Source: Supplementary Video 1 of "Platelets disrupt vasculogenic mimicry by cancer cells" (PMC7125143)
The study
The authors co-culture human melanoma or breast cancer cells with platelets freshly purified from healthy donors, and ask what platelets do in vasculogenic mimicry (VM), the formation of vessel-like structures by cancer cells themselves. Cells are seeded on a layer of extracellular matrix gel (Geltrex or Matrigel).

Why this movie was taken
It is one of three live recordings of human C32 melanoma cells in the VM assay, without or with unstimulated platelets at increasing cancer cell:platelet ratios (1:5 and 1:20 in the supplement; the methods also list 1:2). The file order suggests the first of the set, perhaps the condition without platelets, but no label confirms which condition this is. Single greyscale transmitted-light view, no fluorescent marker mentioned, taken on a CV100 disk confocal microscope. Recording is stated as 8 h; with 96 frames, that is about 5 min per frame if the file covers it all. No clock or scale bar is visible in the frames supplied.

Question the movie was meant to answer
How do C32 cells arrange themselves on the matrix over time, and does this depend on the number of platelets present?

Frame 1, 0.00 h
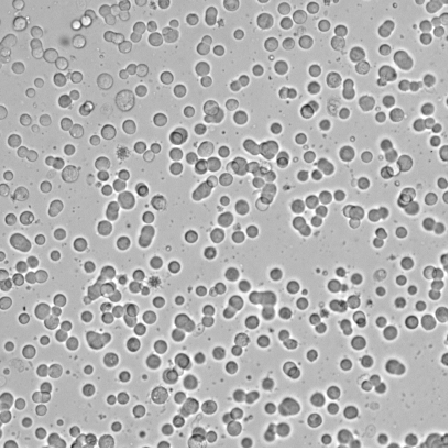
C32 melanoma cells have just been seeded on a basement-membrane gel and have not yet begun to build anything. In other work, such gels offer laminin and collagen IV that tumour cells bind, and C32 cells form vessel-like structures on Geltrex within 6 h, with integrin alpha-3 helping them hold laminin (PMC8254274). The cells can spread, pull on the soft matrix and on each other through actomyosin, and draw themselves into cords and loops. This is vasculogenic mimicry in its assay form: cord formation alone does not prove a perfused lumen. The experiment asks whether platelets, which carry growth factors and adhesion molecules, alter this process in a dose-dependent way.

For now nearly every cell is round and smooth-edged with no visible protrusions, as expected of detached cells whose cortical tension still outweighs adhesion. They lie scattered fairly evenly, many single, others in pairs, short chains or small clumps, which probably reflect incomplete dissociation or chance settling. Many dark specks about a fifth of a cell's width lie between them, a plausible relative size for platelets, and at least two spiky rosettes about as wide as a cell look like clumps of similar particles. Platelets are therefore probably present and partly aggregated, although nothing labels them and debris could look alike. A few pale, ghost-like cells may be damaged or may lie at another focal height. The gaps between cells are simply matrix not yet covered by cells, not the meshes of a network.

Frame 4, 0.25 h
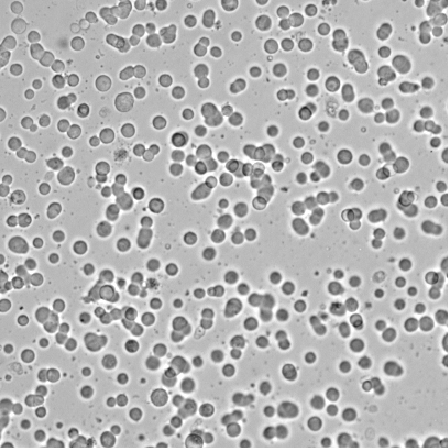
The melanoma cells that were already touching are tightening their contacts, while isolated cells stay round and almost in place. Within minutes, several pairs go from two circles meeting at a notch to one smooth oval, and a short arc of cells draws closer together. Focus softens over this quarter hour, so some of the smoothing is optical; the groups that also shorten are the firmer evidence.

This looks like early compaction. New adhesions, probably cadherin-based, would lower tension where cells meet, as cadherins do in other systems by adding adhesion and by relaxing the cortex at the contact (PMC3722483), so the contact widens and the remaining actomyosin cortex pulls the pair into a rounder outline. Fusion is unlikely, and in some pairs one cell may simply be shifting over the other, which a transmitted-light projection would show as overlap. So although chance settling may have brought these cells together, they are now remodelling their contacts.

Cell–cell adhesion therefore shows before obvious spreading on the matrix: no clear long protrusions or bridges across gaps are visible. The clusters remain local, with no network yet and no identifiable contribution from platelets.

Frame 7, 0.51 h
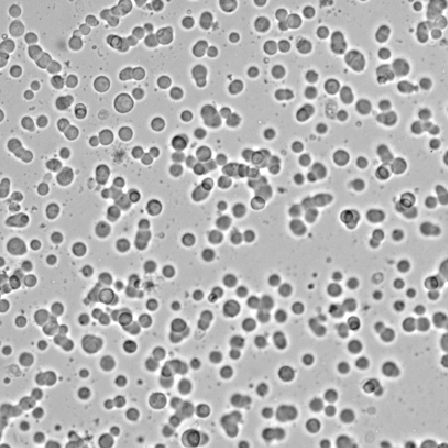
The touching melanoma cells keep compacting, and adhesion is now rounding small groups into single bodies. Several pairs that met at a notch become smooth capsules, some that were already oval become nearly circular, and a short row of cells draws into one continuous lobe. The change is gradual. This sequence from notched to oval to round suggests that contacts are widening while actomyosin tension shrinks the free surface, much as a droplet rounds up.

Some cells are also climbing onto neighbours: sharp ring-like outlines now overlap other cells in a few clusters, most clearly where a loose trio became a stacked clump. This strengthens the earlier overlap caveat, since stacking can also make a pair look like one disc. One small cell beside a partner turns dark and shrunken, possibly through damage.

Isolated cells remain round and show no clear protrusions. Cell–cell cohesion still outpaces spreading on the matrix, so clusters, not cords, are forming.

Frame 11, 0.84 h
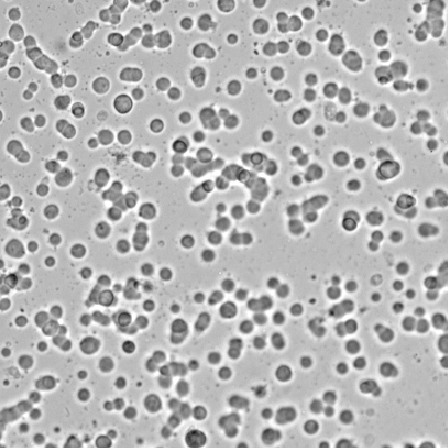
The melanoma cells are still building through contact, and the larger groups are now starting to knit into short continuous bands. In the central aggregate, beaded outlines smooth as adjoining cells widen their contacts, leaving an arched strip. One sharply ringed cell at its end loses its ring and takes on the look of its neighbours, probably sinking from on top of the group to the gel and wedging in. Elsewhere, a V-shaped trio closes up, notched pairs become capsules, and one capsule rounds into a disc; a neighbouring pair has become a large stacked oval.

Whether a group rounds up or stays elongated probably depends on its starting geometry and its grip on the matrix: pairs can relax like droplets, while longer rows may be held open by several anchor points.

The small dark cell I suspected was damaged has blended into its partner as a smooth oval, so it was more likely perched on it. Single cells remain round, without clear long protrusions, and wide gaps stay unbridged.

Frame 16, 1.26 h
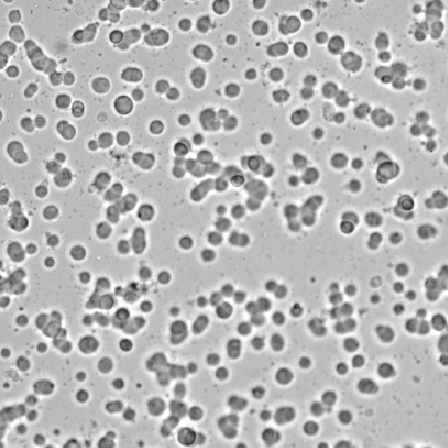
The melanoma cells are now joining across short gaps as well as compacting within existing groups. Two neighbouring small clusters below the large bare area draw together into a column, and loose cells around a nearby trio close ranks. Probably some cells make brief, fine contacts and haul themselves together, or the soft gel transmits their traction; no long protrusion is visible, so passive drift into contact remains possible.

Compaction continues in parallel: several notched pairs become ovals or discs, and a loose group nearer the lower edge fuses its outlines into one branched body. Cohesion is not simple rounding, though. One group first looks continuous, then its two limbs part again, suggesting that cells slide and trade contacts. In the central aggregate one end cell loses its ring and blends into a lobe, while another at the arch becomes sharply ringed, probably perched on top or rounded up.

A dark speck reaches one single cell and stays on it; whether it is platelet material or debris is unclear. Wide gaps remain unbridged.

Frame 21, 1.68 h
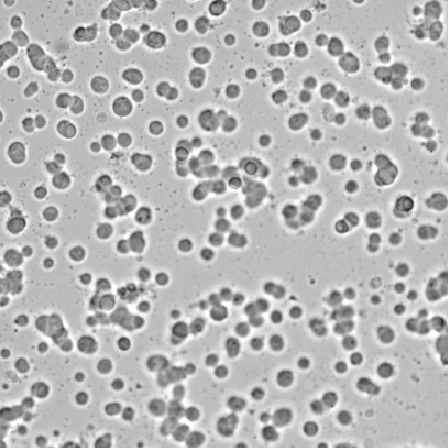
The melanoma cells are turning stacks into side-by-side contacts, so groups grow sideways as well as rounding up. In the column near the lower edge, a large ringed cell gives way to two adjacent discs that extend the chain. In the left-hand lower cluster, a dark ringed cell pales quickly and then blends into a smooth band. Probably these perched cells gain adhesion to the gel and to their neighbours, then wedge down between them; simple settling could contribute. Not all do so: the ringed cells in the central aggregate remain perched, with one only changing contrast, probably through focal height.

Short-range recruitment continues. A small ringed cell widens and meets its neighbour, a nearby loose pair joins, and a trio beside the central aggregate draws closer. One lobe of that aggregate becomes smoother and rounder.

Amid the debris in the lower-left cluster, small ringed beads appear, perhaps blebs from a dying cell; platelet clumping cannot be excluded. Without long protrusions or bridges, the groups remain islands rather than a network.

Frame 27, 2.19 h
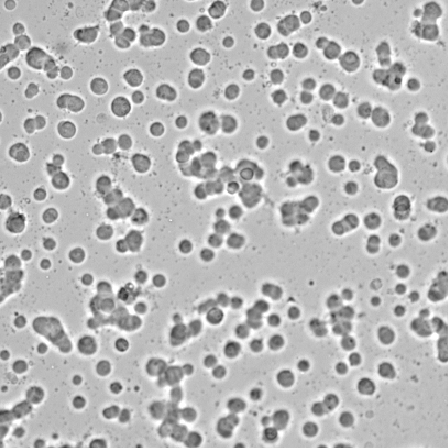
The melanoma cells are consolidating loose groups into cohesive bodies, and the central aggregate is gaining a short strand toward its neighbour. The open cluster to its right closes its internal gaps and becomes a compact block, while the scattered quartet above draws together. Notched pairs become capsules, and a lobed group near the lower left becomes a smooth, tapered body. Because that body and a bottle-shaped group stay elongated, matrix grip or cell rearrangement probably still resists full rounding.

The strand, at the aggregate's lower right, points toward the compacting block. It forms where a clump of dark specks, present in this gap since seeding and already drawn closer, now lies against the aggregate. So it may be a cell process reaching out along adherent particles, probably platelets, or particles and gel being pulled in by the cells; no traction-bearing bridge is established.

Perched cells behave differently: one on the right loses its ring and lines up with its neighbours, whereas a central one turns pale and irregular, perhaps rounding away or becoming damaged. The beaded material in the lower-left cluster condenses into a darker clump, which could be a dying cell or platelets.

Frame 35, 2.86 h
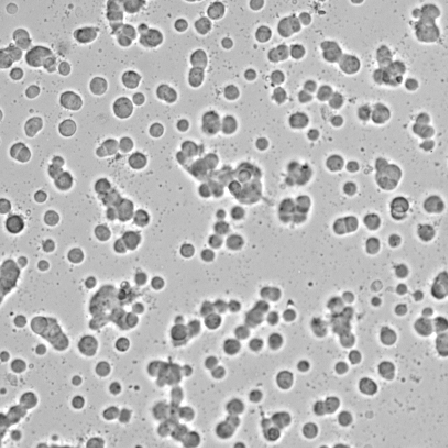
The melanoma cells are closing gaps within groups faster than they are linking groups, so the islands become denser rather than forming a mesh. The open cluster beside the beaded clump fills in to a broad block, and the right half of the central aggregate merges into one straight-edged mass. Two rounded bodies above that aggregate meet, showing that short-range recruitment continues. This is not the only course open to C32 cells: in the two companion recordings, cells at this age already elongate and span gaps with cords. Almost none do so here.

Probably contacts keep widening under actomyosin tension, with grip on the gel too weak to hold groups open: the bottle-shaped group shortens its neck, and several pairs become discs. The tapered lower-left body instead shows clearer internal boundaries, supporting cohesion of separate cells rather than fusion.

The central cell I suspected was damaged quickly regains a dark, round outline and settles among its neighbours. The strand persists but barely extends; the block opposite tightens mostly from its far side and its near face shifts only slightly, so traction along the strand is not yet shown. The beaded clump loosens into ringed beads, perhaps blebs from a dying cell or platelets.

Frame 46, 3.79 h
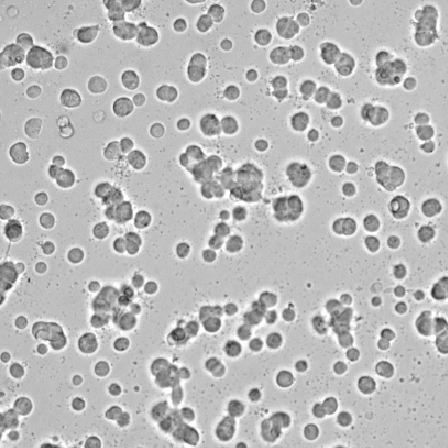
The melanoma cells now show probable mechanical coupling across a gap. The strand from the central aggregate reaches the four-cell block opposite, and over this hour the block shifts toward the aggregate by almost half a cell's width. Probably actomyosin shortens a cell process, though pulled matrix or adherent particles could do the same. A second thin strand appears at the left edge between a dark cell and the group below, as the cell edges toward it.

Compaction continues alongside: the block above the tethered one becomes a nearly seamless disc, and the tapered lower-left body bends into a hook, so it is still rearranging. Three neighbouring bodies close in on one of the speck rosettes that has lain between them since seeding, now broken into a small dark knot and loose grains. Probably the cells adhere to it, or it simply lies where they meet; if these are platelets, they sit at a forming contact.

Some cells are blebbing. One in the upper left repeatedly pushes out a pale crescent, once drawing it back, then becomes two ringed globes; death, vigorous blebbing or division could each look like this. A cell in the lower-centre trio darkens beside a pale bleb. The beaded clump becomes two small dark bodies, perhaps shrunken cells. These few links do not yet form a mesh.

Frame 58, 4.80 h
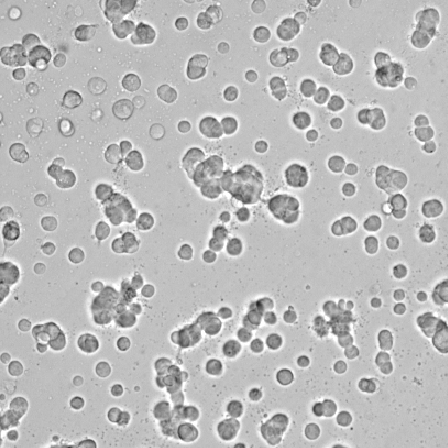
The melanoma cells are now joining neighbouring islands into longer bands. The lower-centre trio aligns with the cluster beside it and their outlines merge, then a fine strand appears between its lower end and the column below. The darkened cell in that trio is absorbed into this band, so perching or contrast change is likelier than death; the pale body persists at its end.

The tethered block draws nearer the central aggregate, roughly halving the remaining gap, and its facing side sharpens to a point where the strand attaches, which supports tension, probably actomyosin-driven. The left-edge strand broadens into a tapered process, and a nearby single cell grows a short tail. Compaction continues in the left-middle cluster, while the hooked body curls into a small closed group around a pale ring-bounded body, not a network mesh.

Several upper-left cells become pale and thin-edged. They look much as cells in that region did at the start, and specks there change contrast too, so a focus shift explains this better than leaking membranes. Specks fringe some clusters; their size suits platelets, but nothing labels them. Most islands remain separate.

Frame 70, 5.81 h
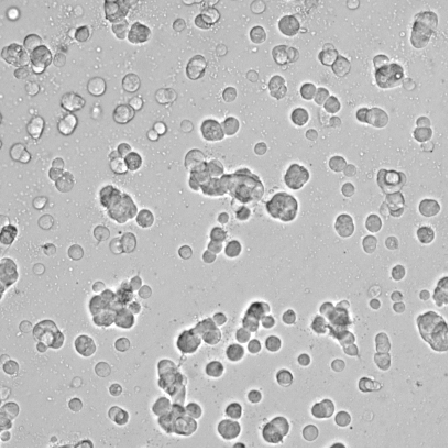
The melanoma cells are now compacting existing islands, and the network gains almost no new links. In the lower-centre band, the end nearest the column rounds into one dark mass, taking in much of the pale terminal body. Contact tension is probably balling up the band rather than lengthening it, although its fine strand to the column persists. Within that column, a straight-sided stalk clearly joins the upper and lower groups, perhaps a cell stretched between two anchors. The tethered block stays pointed toward the central aggregate and moves a little closer, leaving only a narrow cleft between them, so the link has become almost direct contact.

A pale blister swells from the underside of the central aggregate, brightens, then fades within the hour while the cells beside it keep their look, so this is probably true blebbing. One cell of the upper-left converging trio also turns foamy and lobed, which fits blebbing or damage. The wider change there is weaker evidence: many upper-left cells turn pale or bright while keeping their outlines, and bright specks become common as dark ones become fewer. A focus shift would produce both, so neither widespread cell failure nor an increase in particles is shown. Platelets remain unlabelled.

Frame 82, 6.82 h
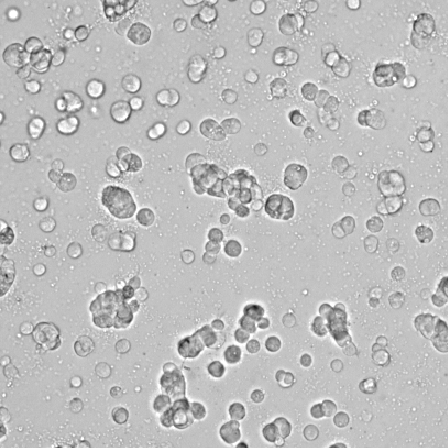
The melanoma cells keep compacting, and the culture is moving toward rounded islands rather than a mesh. The tethered block closes almost all of the gap to the central aggregate, loses its pointed tip and becomes a smooth disc, while a pale vesicle appears where the strand met the aggregate. The link therefore seems to end by bringing two islands together rather than by lengthening into a cord, although the process could also have detached or lost tension. The lower-centre band's strand to the column thins to a faint remnant, while the column holds together along its straight side. The left-middle cluster smooths from lobed to ovoid, consistent with cortical tension, and at the right a touching pair becomes one body in about a quarter of an hour.

One dark round cell above and to the right of the central aggregate elongates and is cut across its middle by a pale line within about half an hour, as in division. One half then turns into a pale blister and the rest into a dark, angular body. This could be a failed division or a dying cell, and nothing here reports which. Many upper-left cells turn bright and thick-rimmed but keep their shapes, and the specks brighten with them, so focus is the likelier cause than swelling. The specks remain unidentified as fragments or platelets.

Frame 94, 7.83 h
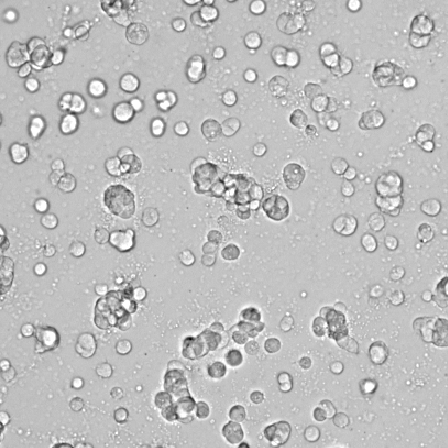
The melanoma cells end this interval as compact islands rather than a network, with local contact-building still running while a few cells break up. Touching cells keep rounding: a pair right of the central aggregate becomes one oval, small groups near the lower edge tighten into discs or capsules, and the once-tethered block now abuts the central aggregate. The lower-centre band makes the main new link, with fine strands and a pale body bridging to the cluster beside it. A stretched cell process or membrane bleb could explain this. The column keeps its straight side, which tilts as the groups shift, and a clear dome swells at its top, probably a bleb.

Two small single cells, one just below the central aggregate and one near the right edge, fade from smooth discs to faint patches of granules while their neighbours stay outlined, so they have probably lysed. Bright vesicles appear inside the lower-left cluster, then in the central aggregate, and granules gather around both. Blebbing or cell breakup would fit, although brightening of single cells across much of the field points to a focus change too. The dark angular cell becomes rounder and paler, so it is not clearly dying. The granules could be cell fragments, platelets or both.

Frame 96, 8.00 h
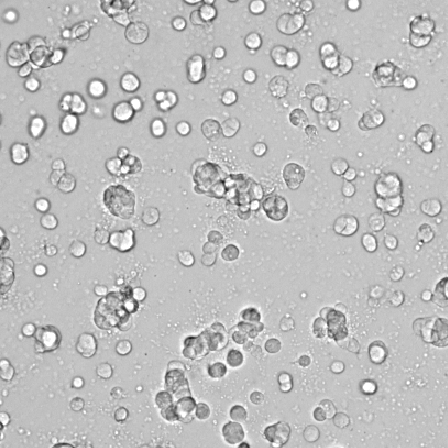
The melanoma cells finish the recording as separate compact islands, with only small-scale remodelling in these last minutes. Touching cells are still cohering: a notched pair at the left edge becomes one smoother oval, and the irregular bright cell near the lower right rounds up. Both fit cortical tension outweighing grip on the gel. Protrusions remain short: a small cell right of the lower-centre groups keeps a fine tail, a thin, kinked spike persists beside the central aggregate near the formerly tethered block, and the tapered cell below the right-hand cluster pales further, probably retracting or losing integrity. The column still holds its straight side.

Over the whole recording, adhesion produced aggregates and a few transient links, but no closed mesh. In the two companion recordings the same cells built cords and closed loops in the same time, so C32 cells can do it in this assay. What held these cells back is not shown. The abundant specks fit a high platelet dose, but without a marker that remains a guess.

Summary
C32 melanoma cells on a basement-membrane gel can bind matrix and one another; the balance between matrix grip, cell–cell adhesion and actomyosin tension probably decides whether they form cords or balls. Here cohesion won. At 0.00 h the cells were round, mostly single or in small groups, among many platelet-sized specks and a few speck rosettes. By 0.84 h touching cells were widening their contacts, pairs were becoming ovals and the central aggregate was an arched strip. By 2.86 h neighbours had been recruited across short gaps, roughly halving the number of separate bodies, and dense islands stood among bare matrix. From about 3.3 to 4.8 h a few thin strands linked islands; one four-cell block was drawn step by step to the central aggregate, almost reaching it by 5.81 h and touching it by 7.83 h. A few cells blebbed, and two small ones broke into granules late. The general paling and brightening of cells and specks after about 4.8 h is mostly a slow focus shift. At 8.00 h the islands were mostly separate, with no closed mesh.

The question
The movie alone shows how these cells arrange themselves: scattered cells (0.00 h) compact into short bands and clusters (0.84 and 2.86 h), then into larger islands (5.81 and 8.00 h), without an extended network. A network could still form later or outside this field.

The two companion recordings show a different outcome. In the second, cells are spindle-shaped by about 1.3 to 1.7 h, cords and loops stand by 2.86 h, and a dense mesh persists to 8 h. In the third, cords, some loops and many isolated clumps form. The failure here is therefore not a general property of C32 cells, which also form vessel-like structures on Geltrex in other work (PMC8254274). At 2.2 to 3.8 h, open gel here carries roughly four to seven times as many dark specks as in the second recording, and up to about twice as many as in the third. If the specks are platelets, this is probably the highest dose, not the platelet-free condition that the file order suggests, and more platelets go with less network. I am moderately confident. Nothing labels the specks; with the file order taken literally the conclusion would reverse. There is one field per condition, and this one began with roughly 15 to 20% fewer cells, so dose dependence needs labelled conditions and replicates.

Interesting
First, the strand that tethered the block began at a clump of dark specks lying in the gap since 0.00 h, which was drawn to the aggregate before the block was. The block then moved by more than a cell's width between 2.86 and 7.83 h and became pointed on the way. I am moderately confident that tension acted along it. It could be a cell process, strained gel or a platelet bridge. Actin and CD41 labels, laser cutting and beads in the gel would distinguish these.

Second, specks fringe the aggregates, and three bodies close in on a rosette of them (3.79 h). In other work tumour-cell podoplanin binds platelet CLEC-2 (PMC10983743); whether C32 cells use it is not known here. Granules look denser around several aggregates at 8.00 h, but focus makes them bright and some come from cells breaking up. CD41, annexin V and membrane-labelled C32 cells would separate platelets from fragments.

Third, some groups contain a bright, ring-bounded centre, including the curled left-hand group and one at the right at 5.81 h. In the curled group a ringed body appeared there before the group closed around it, and in the right-hand group the ring was lost by 6.82 h. A perched cell or a bleb fits better than a lumen, in which I have low confidence. Confocal stacks with a membrane label, a viability dye and dextran would decide.

